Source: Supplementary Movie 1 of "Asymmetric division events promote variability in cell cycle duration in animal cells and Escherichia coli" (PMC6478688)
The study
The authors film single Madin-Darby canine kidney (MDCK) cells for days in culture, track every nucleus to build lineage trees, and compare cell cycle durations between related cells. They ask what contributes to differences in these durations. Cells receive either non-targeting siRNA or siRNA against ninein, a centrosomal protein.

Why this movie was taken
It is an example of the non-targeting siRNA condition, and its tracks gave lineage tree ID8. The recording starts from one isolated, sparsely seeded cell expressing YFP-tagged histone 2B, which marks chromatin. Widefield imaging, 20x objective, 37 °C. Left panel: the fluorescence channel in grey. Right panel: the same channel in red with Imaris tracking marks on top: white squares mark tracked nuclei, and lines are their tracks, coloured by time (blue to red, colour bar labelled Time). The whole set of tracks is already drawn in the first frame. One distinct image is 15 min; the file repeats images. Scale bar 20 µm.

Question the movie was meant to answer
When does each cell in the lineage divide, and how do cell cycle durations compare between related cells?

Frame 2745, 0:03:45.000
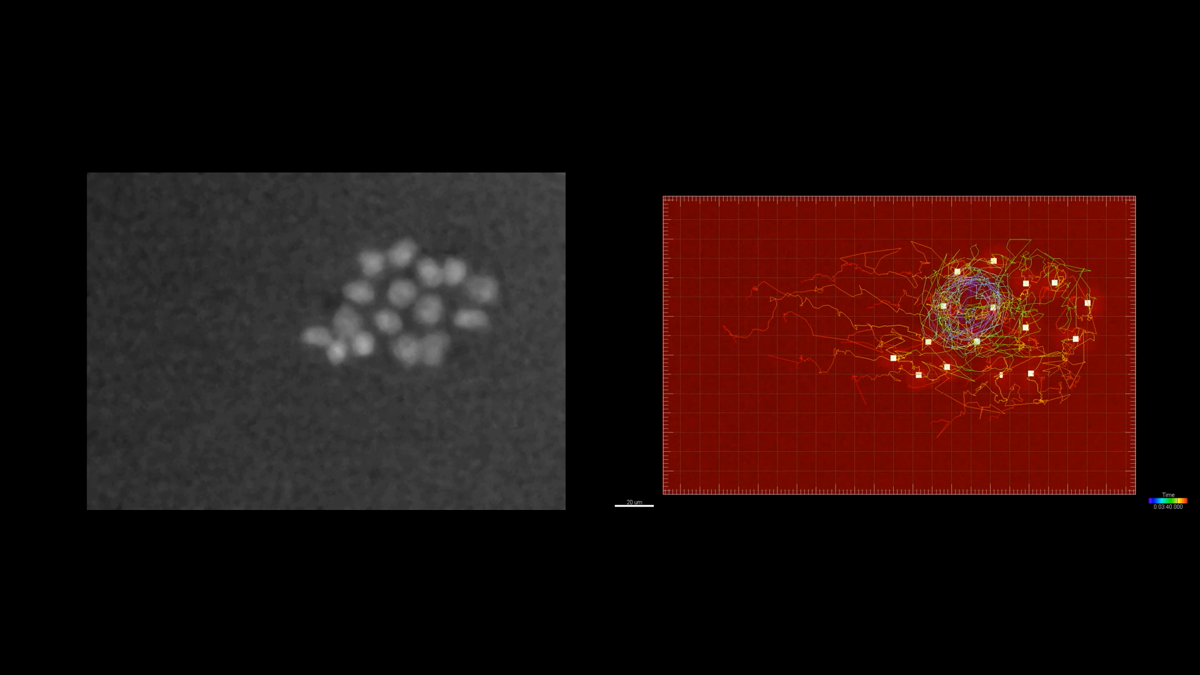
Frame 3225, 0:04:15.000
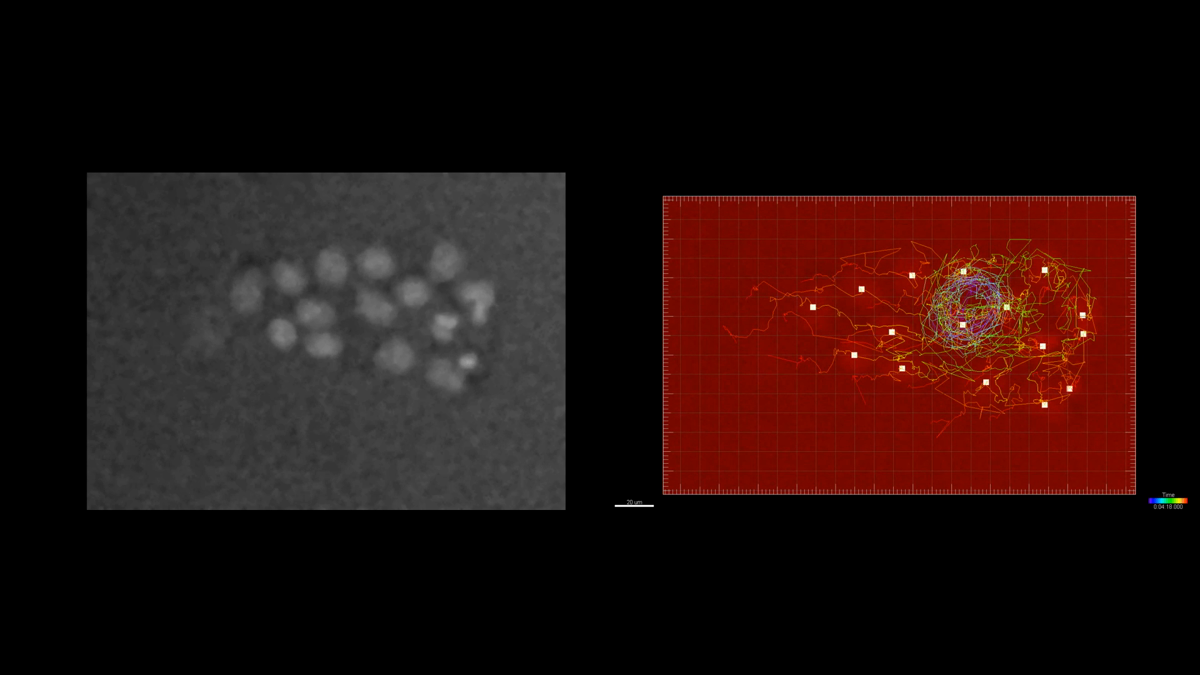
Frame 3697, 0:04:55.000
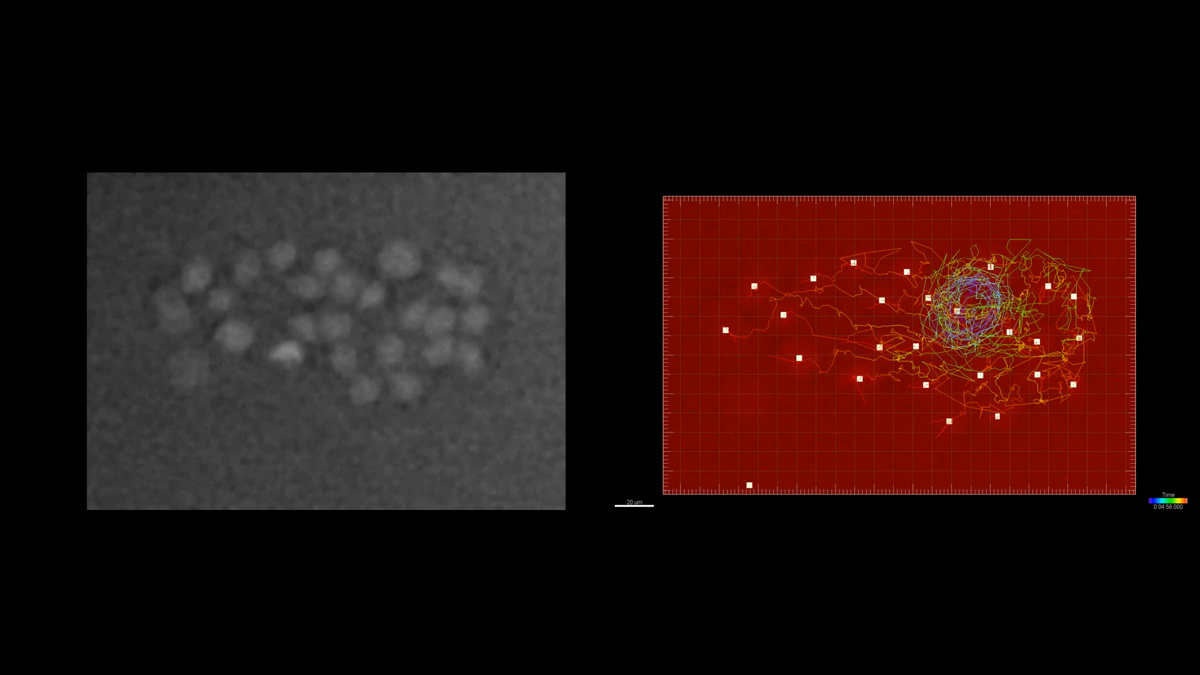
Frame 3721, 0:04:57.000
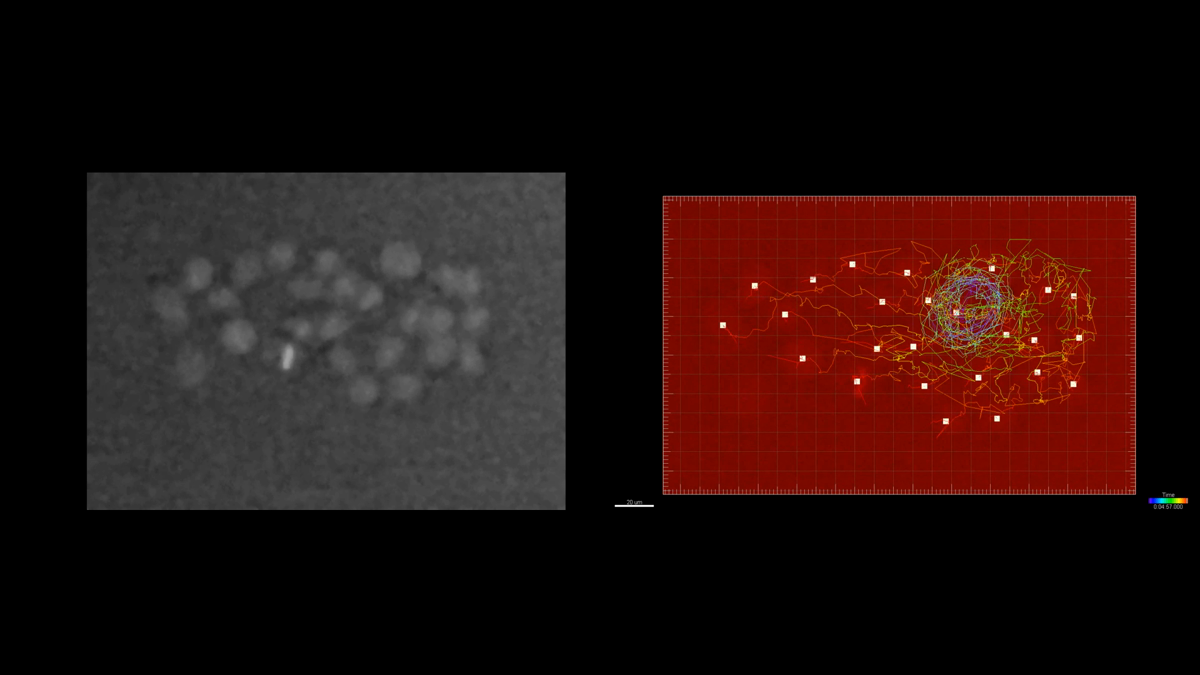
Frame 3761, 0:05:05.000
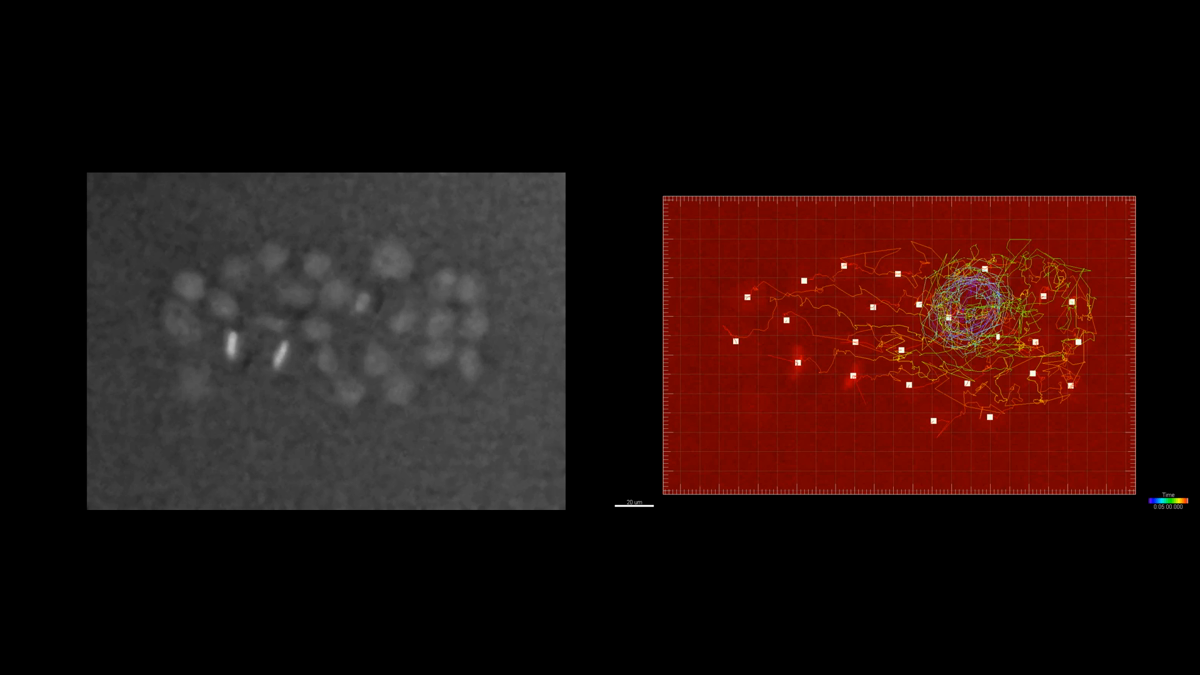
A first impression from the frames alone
The cell recorded as lost may have re-attached and survived as an untracked, dim leading-edge cell. Seen: a whole nucleus becomes compact and bright and jumps about 20 µm out of the clone (still a bright dot near frame 3009). The dot then fades and a dim, nucleus-sized signal appears close by (frame 3116). That signal is present in every later sheet frame to the end, about 15 h, and shifts forward roughly with the front. By frames 3697-3761 it looks almost like neighbouring nuclei, yet no tracking square sits on it. Inference: apoptotic debris usually fragments or floats away, so a cell that rounded, left the epithelium and re-spread is a serious alternative to death. If it lives, it is about 24 h old and undivided at the end, and the tree records a false loss. Dropping such cells would remove slow or stressed cells from the cycle-length comparison.

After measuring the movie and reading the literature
A cell marked lost may have survived
In one film, one kidney cell's nucleus shrank to a bright dot and left its colony, then after about 2.5 hours opened into a dim, nucleus-sized, untracked object that stayed at the colony edge for 14 hours, so the cell may have lived, although nothing in the film tests directly whether it was alive.

This is one cell in one clone. The film has no death or membrane marker and no phase contrast, so whether the cell lived is untested; what follows is the most likely reading.

A nucleus at the left edge of the clone condenses and leaves the sheet, and its tracking mark disappears. It becomes compact at frame 2920 and one image later lies about 40 px (about 20 µm) away. For ten images it is a round dot, smaller and rounder than metaphase plates in the same film. It hardly moves, unlike a floating body that is present for one image only.

The decisive images are 3060 to 3088. The average of five images before 3060 shows no nucleus-sized disk. At 3060 a disk appears with the dot at its edge, at 3074 only a speck remains, and at 3088 the disk is alone. By one threshold rule the histone signal runs 20k, 26k, 22k, 22k at 3046, 3060, 3074 and 3095. The simplest reading is that the dot opened into the disk.

For the remaining 14 h the disk keeps a bounded, mottled outline with a neighbour-like edge. Its signal stays near 12-14k against blank noise of about 1.2k, while one leading neighbour falls from 27k to 15k. No mark sits on it in the frames viewed.

Several measurements go the other way. The fixed-aperture reading drops at the hand-over. The body had already dimmed from 27k to 17.5k before opening, and the disk holds about half of the rough 23-33k measured before ejection. Compaction raises readings by 10-35% in two control nuclei, which cannot explain a loss relative to the earlier interphase nucleus; flattening or leakage might. The disk advances for about 6 h, then stops advancing, drifts downwards and is nearly still at the end while the neighbour goes on. It never divides. A swollen, adherent dead remnant fits these points; lack of fading and the early movement fit it less well. I put survival at about 60% and a dead remnant, free or carried, at about 32%.

The second movie showed no such event (0 of 1). The parts of the paper opened do not mention this cell; Figs 3-5 and Supplementary Data 3 were not seen. Methods describe gap-free tracking with manual correction, under which a dim nucleus could be missed (inference). Recovery after nuclear condensation is known as anastasis after induced death; simple rounding and re-attachment is equally possible here. A false loss in this tree is plausible, but a bias in the paper's comparison cannot be shown from one cell. The phase-contrast images could settle it.

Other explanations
1. Dead cell: pyknotic nucleus swells by secondary necrosis and leaves a ghost stuck to the dish (about 27%). For: about half the signal lost, dimming before opening, abrupt swelling, little movement late, no mitosis. Against: no decay over 14 h, about 35 µm forward movement in the first 6 h, mottled nucleus-like outline.
2. Corpse carried by or inside a leading cell (about 5%). Against: nucleus-sized, 50-70 px from the nearest leading nucleus, step correlation only 0.27 and 0.36.
3. Unrelated faint cell passing under the dot (about 5%). For: faint smudges in Movie 2, slightly raised signal before 3060. Against: no disk in the averaged images before 3060, and the dot disappears as the disk appears.
4. Mitotic arrest and slippage (about 2%). Against: round body, not a plate; cell apparently only about 8 h old (birth by eye).
5. Defocus, display or encoding artefact (about 1%). Neighbours do not change at the event; the global display jump comes only at 3739-3746.

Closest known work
PMC6170572 (opened by passages), review of anastasis: filmed cultured cells recover after shrinkage and nuclear condensation, including non-cancer cells. Same: condensation and shrinkage, then return of a normal-sized nucleus. Differs: death there was induced and washed out, with mitochondrial or caspase markers. Left as new: at most one uninduced MDCK event, seen with H2B alone, without proof of apoptosis or of survival.
PMC5310529, PMC9293995, PMC4355673 (search openings only): apoptosis reversal after induction or stress.
PMC11378474, PMC7349681 (search openings only): reviews of epithelial extrusion; re-attachment not checked.
PMC6039982, PMC13082645, PMC11809811 (search openings only): lineage trees and tracking; none shown to treat this kind of loss.

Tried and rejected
Gaussian fits to the haze were unstable, with the width at its bound. A low-threshold watershed merged neighbours and noise, so its nucleus counts and medians were not used; automatic tracking was replaced by hand-seeded centroids, so those positions depend on seeds. My first draft said the haze moved with the front throughout and that compaction explained most of the missing signal; both went too far against checks and are withdrawn. A long metaphase in the mother (plate visible 2423-2514, about 1.8 h) is by eye only and not claimed. Bias in the paper's cycle lengths cannot be tested from one cell.

